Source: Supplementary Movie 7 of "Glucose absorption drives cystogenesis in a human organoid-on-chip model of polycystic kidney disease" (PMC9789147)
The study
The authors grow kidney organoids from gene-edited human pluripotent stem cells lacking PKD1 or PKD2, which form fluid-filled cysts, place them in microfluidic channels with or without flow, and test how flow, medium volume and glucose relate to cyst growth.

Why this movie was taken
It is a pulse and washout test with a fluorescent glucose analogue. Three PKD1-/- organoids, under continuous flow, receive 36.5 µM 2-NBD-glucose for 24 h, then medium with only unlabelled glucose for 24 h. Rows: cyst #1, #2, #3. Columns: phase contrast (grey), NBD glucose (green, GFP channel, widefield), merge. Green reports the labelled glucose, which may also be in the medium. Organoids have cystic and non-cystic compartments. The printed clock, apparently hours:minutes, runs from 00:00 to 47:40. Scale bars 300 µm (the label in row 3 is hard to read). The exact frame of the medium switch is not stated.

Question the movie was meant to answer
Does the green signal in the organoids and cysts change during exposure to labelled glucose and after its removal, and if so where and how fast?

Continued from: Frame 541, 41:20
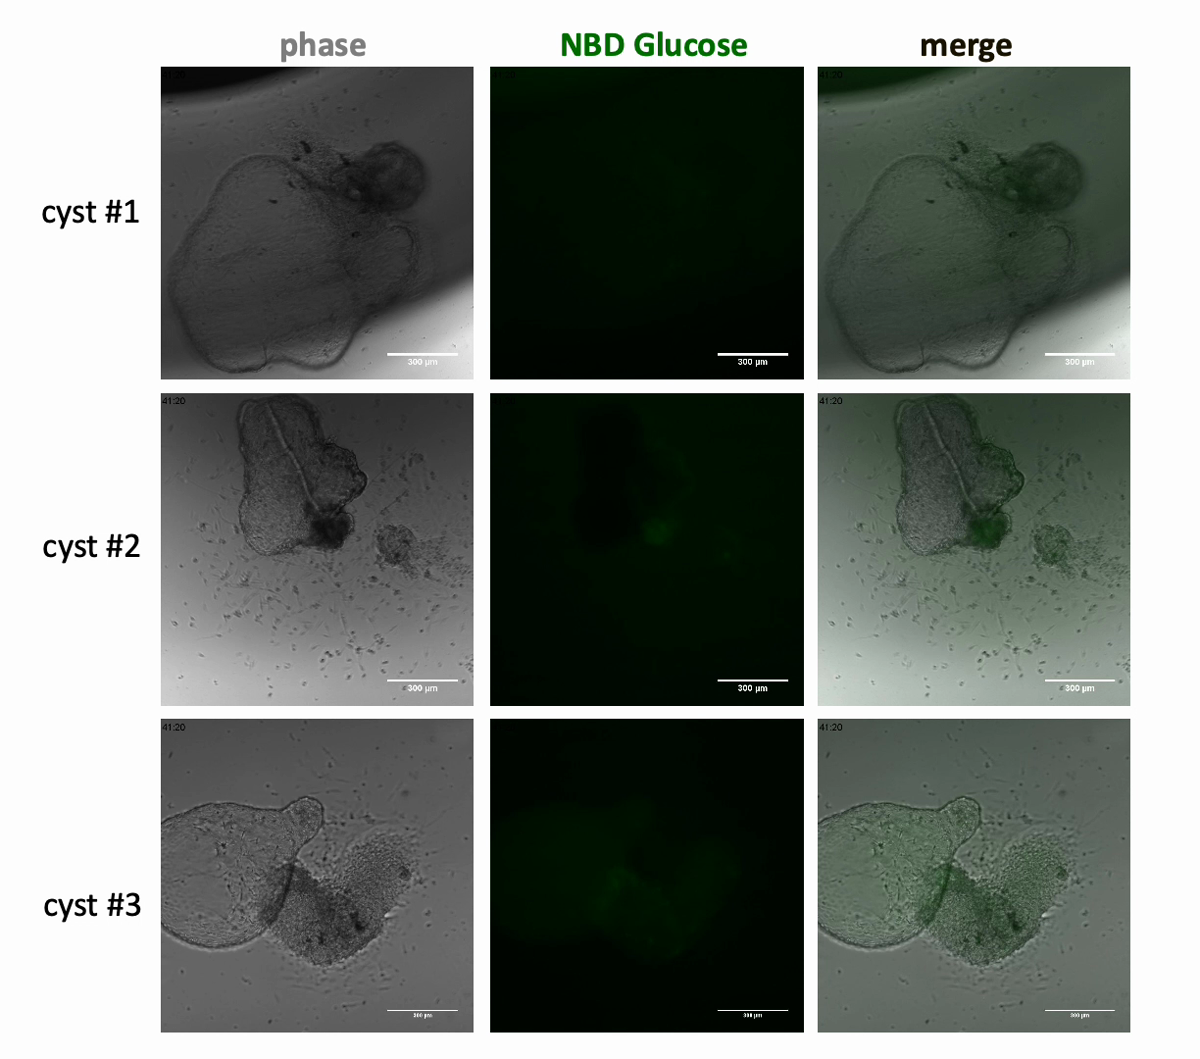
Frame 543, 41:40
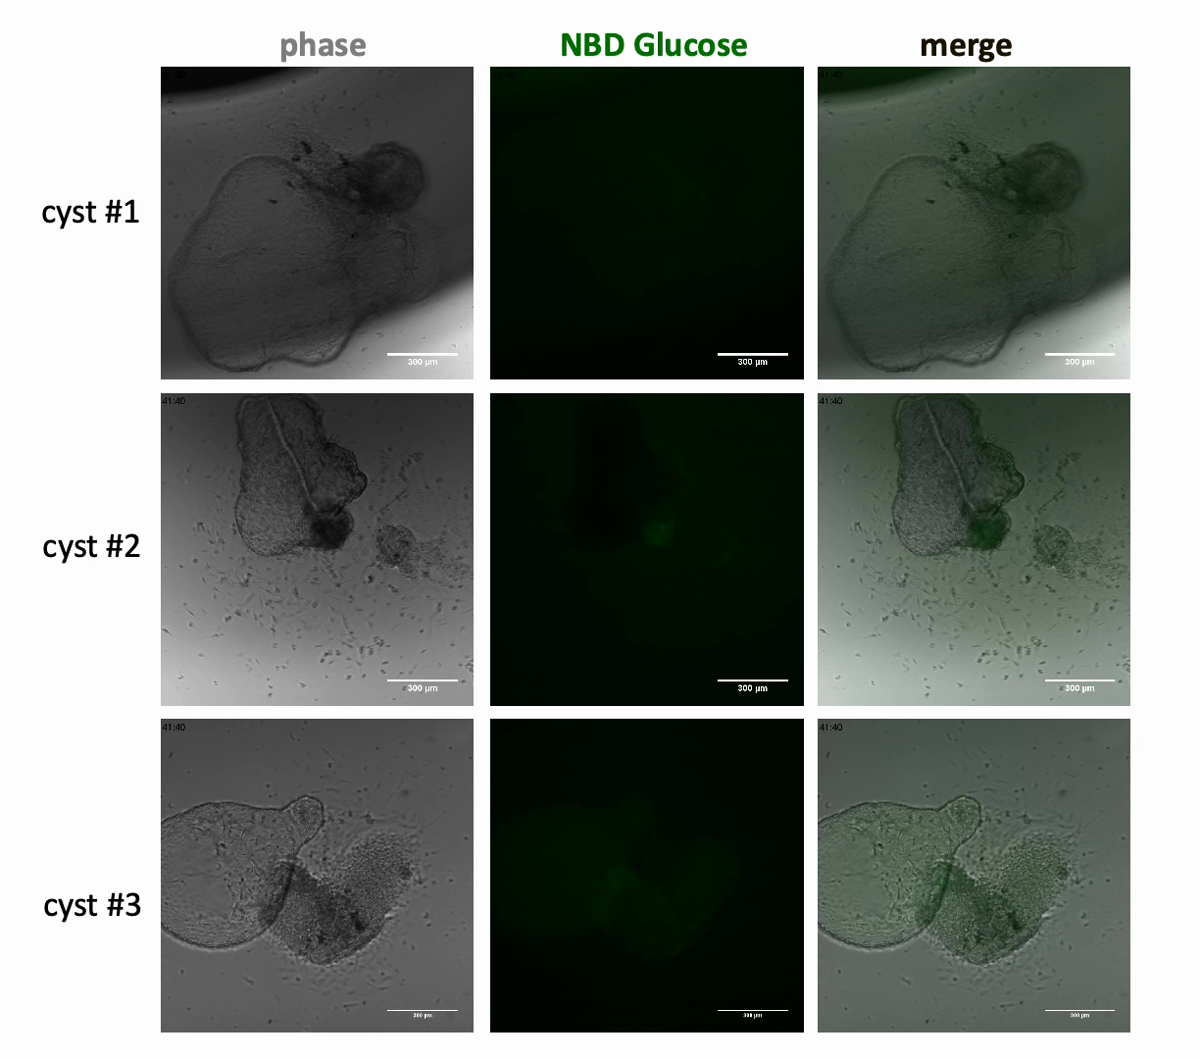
All three organoids hold nearly steady over these 20 minutes, with no new movement of 2-NBD-glucose. Cyst #3 and its dense tissue keep a faint residual glow, the knot of #2 stays brighter than its cysts, and #1 has no clear cyst signal. Any further release is therefore too slow to detect over this interval, as expected once most mobile label has gone. What remains could be trapped label, slowly clearing luminal label in #3, or autofluorescence.

The side bulge of #1 loses its crisp edge and looks flatter, while the main cyst keeps its outline. The thin wall may be slackening or tilting out of focus, so this is not firm evidence of fluid loss. In #2, the fold between the main lobes shifts slightly and the side lobe stays crinkled, showing no recovery of luminal pressure. The bud of #3 keeps its narrow neck.

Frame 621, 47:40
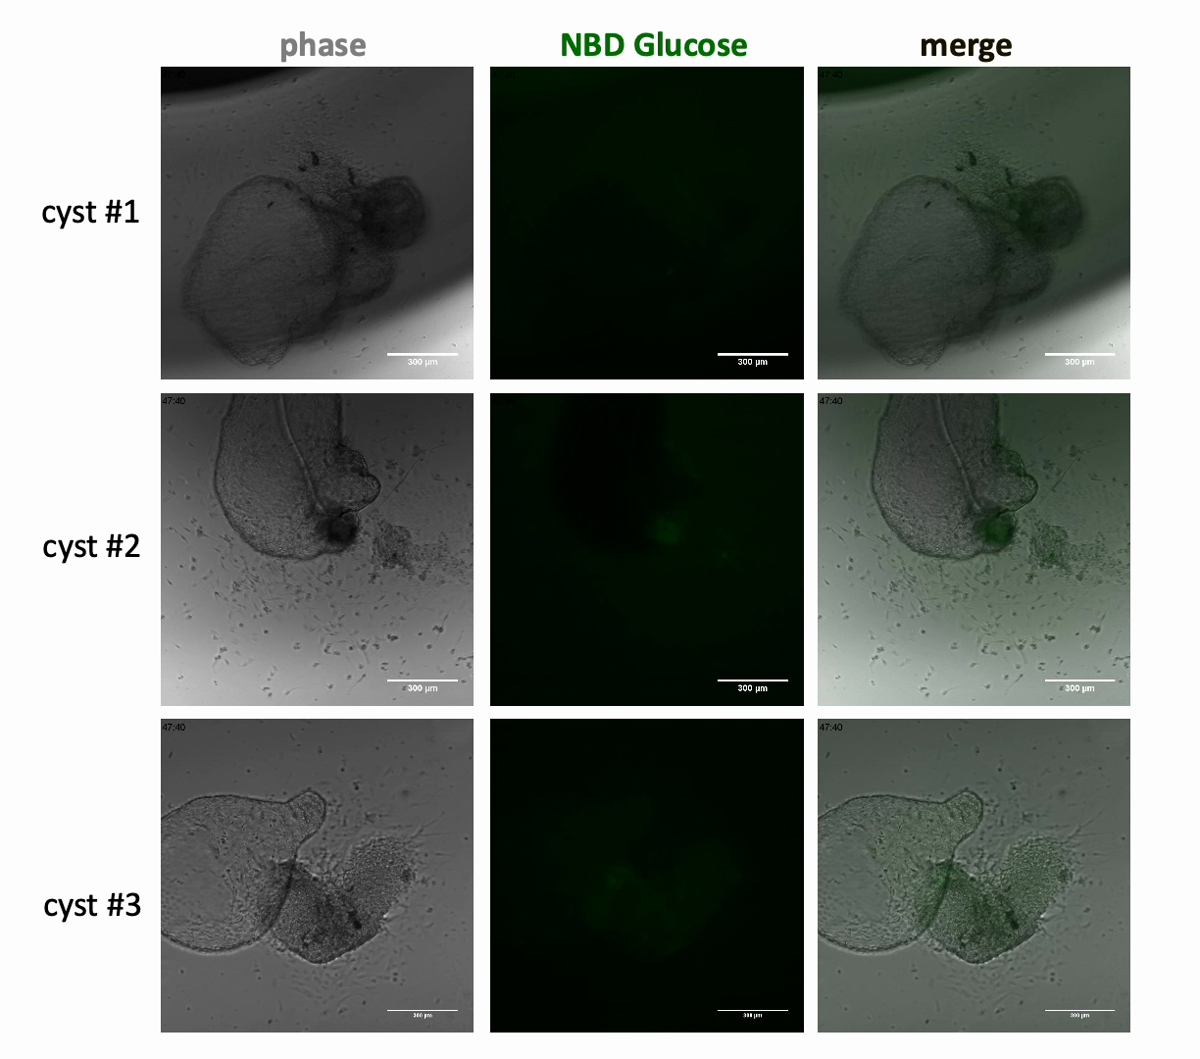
Washout ends with cyst #3 having lost nearly all its visible 2-NBD-glucose, while its dense tissue keeps a faint, patchy signal. The knot of #2 also stays bright beside darker cysts. Both residues are close to what the same tissue showed at 00:00, before labelled medium arrived, so autofluorescence can explain most of what remains and little label need be permanently trapped. Most label was thus mobile, clearing from #1 and #2 within hours and from #3 over most of a day. By about 44:40 cyst #1 has joined #2 as a faint dark silhouette, so its lumen now holds less fluorescence than the residual background.

Fluid handling diverges after the label has gone. Cyst #3 keeps swelling, to about 650 µm in height, beyond the edge of view. Cyst #1 narrows unevenly, partly rebounding around 44:40, and its side bulge separates as a distinct lobe. Fluid loss or transfer is plausible, but its blurred margins and this reversal leave room for rotation. In #2, the main lobe broadens steadily as its dark silhouette widens, probably through net fluid entry or unfolding. Its side lobe smooths and rounds near the knot but remains far smaller than before it crumpled. The neighbouring outgrowth becomes flatter and more irregular, suggesting loosening or renewed spreading.

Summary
PKD1-/- organoids join fluid-filled epithelial cysts to denser non-cystic tissue, and both exchange 2-NBD-glucose with the medium at different speeds. Labelled medium arrived between 00:40 and 01:00, when cysts became dark silhouettes. Non-cystic cells rose above the medium, in #3 by about 02:20, and reached a plateau by about 11:00-13:00, fitting cellular uptake with temporary retention. Signal over cyst #3 rose more slowly, from about 40% to two-thirds of the medium by about 11:20, then levelled off. Cysts #1 and #3 enlarged through 24:40, consistent with net fluid entry by absorption or secretion; #2 changed shape and swung on its tether.

As the medium cleared (25:00–26:40), a thin rim of labelled epithelium stood out on #2 and #3, and all three main cysts then glowed above the medium. The glow halved in about two to four hours in #1 and #2 and six hours in #3. Dense tissue also lost most signal. Its faint remainder equals that at 00:00, before label arrived, so autofluorescence explains most of it, and lasting trapping is unproven. Cyst #3 kept swelling throughout washout, from about 500 to 650 µm in height; #1 grew until about 38:40 and then narrowed, and a side lobe of #2 expanded, then collapsed after 36:40.

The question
The movie answers most of this. Non-cystic tissue exceeds the medium within hours and stays bright to 24:40. Cysts stay darker than the medium, but #3 visibly gains label over about ten hours (01:20 to 11:20). Washout confirms label in all three cysts (26:00–26:40); #2 falls to the medium's level by about 33:40, #1 by about 38:40, and #3 retains only a trace at 47:40. Exact luminal concentration and entry rate are unmeasured, because widefield mixes lumen, wall and medium above and below. The movie does not show the route, apical polarity or whether glucose uptake drives swelling; there is no transport inhibitor, non-cystic control or separate unlabelled organoid, although 00:00–00:40 serves as a short pre-label baseline.

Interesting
First, cyst #3 levelled off below the medium, yet its rise and its exit both took hours. Comparing its glow after the medium cleared with the light it had blocked suggests roughly half the medium's concentration. A wall slowly permeable in both directions, with dilution by entering fluid or some export, fits. Confidence is moderate, because wall signal and overlying medium are included. Confocal lumen measurements with SGLT or GLUT inhibitors and an inert tracer would test it and might explain faster clearance from #1 and #2.

Second, non-cystic cells concentrated label and then released nearly all of it. GLUTs with weak or reversible phosphorylation could do this. Sodium-coupled uptake could too, since part of 2-NBDG uptake by a proximal tubule cell line is sodium-dependent (PMC6328422), but in T cells the label ignores GLUT inhibitors (PMC7116014). Release is fairly certain, the mechanism speculative. Bleaching controls and measurement of phosphorylated label would help.

Third, growth did not require labelled glucose: #3 grew at least as fast in washout, when ordinary glucose remained. Meanwhile the side lobe of #2 crumpled as its neighbour broadened, so lobes may exchange fluid or a wall may leak. Confidence is low to moderate because rotation contributes. Three-dimensional imaging with dextran injected into one lobe, and glucose-free medium, would distinguish these.

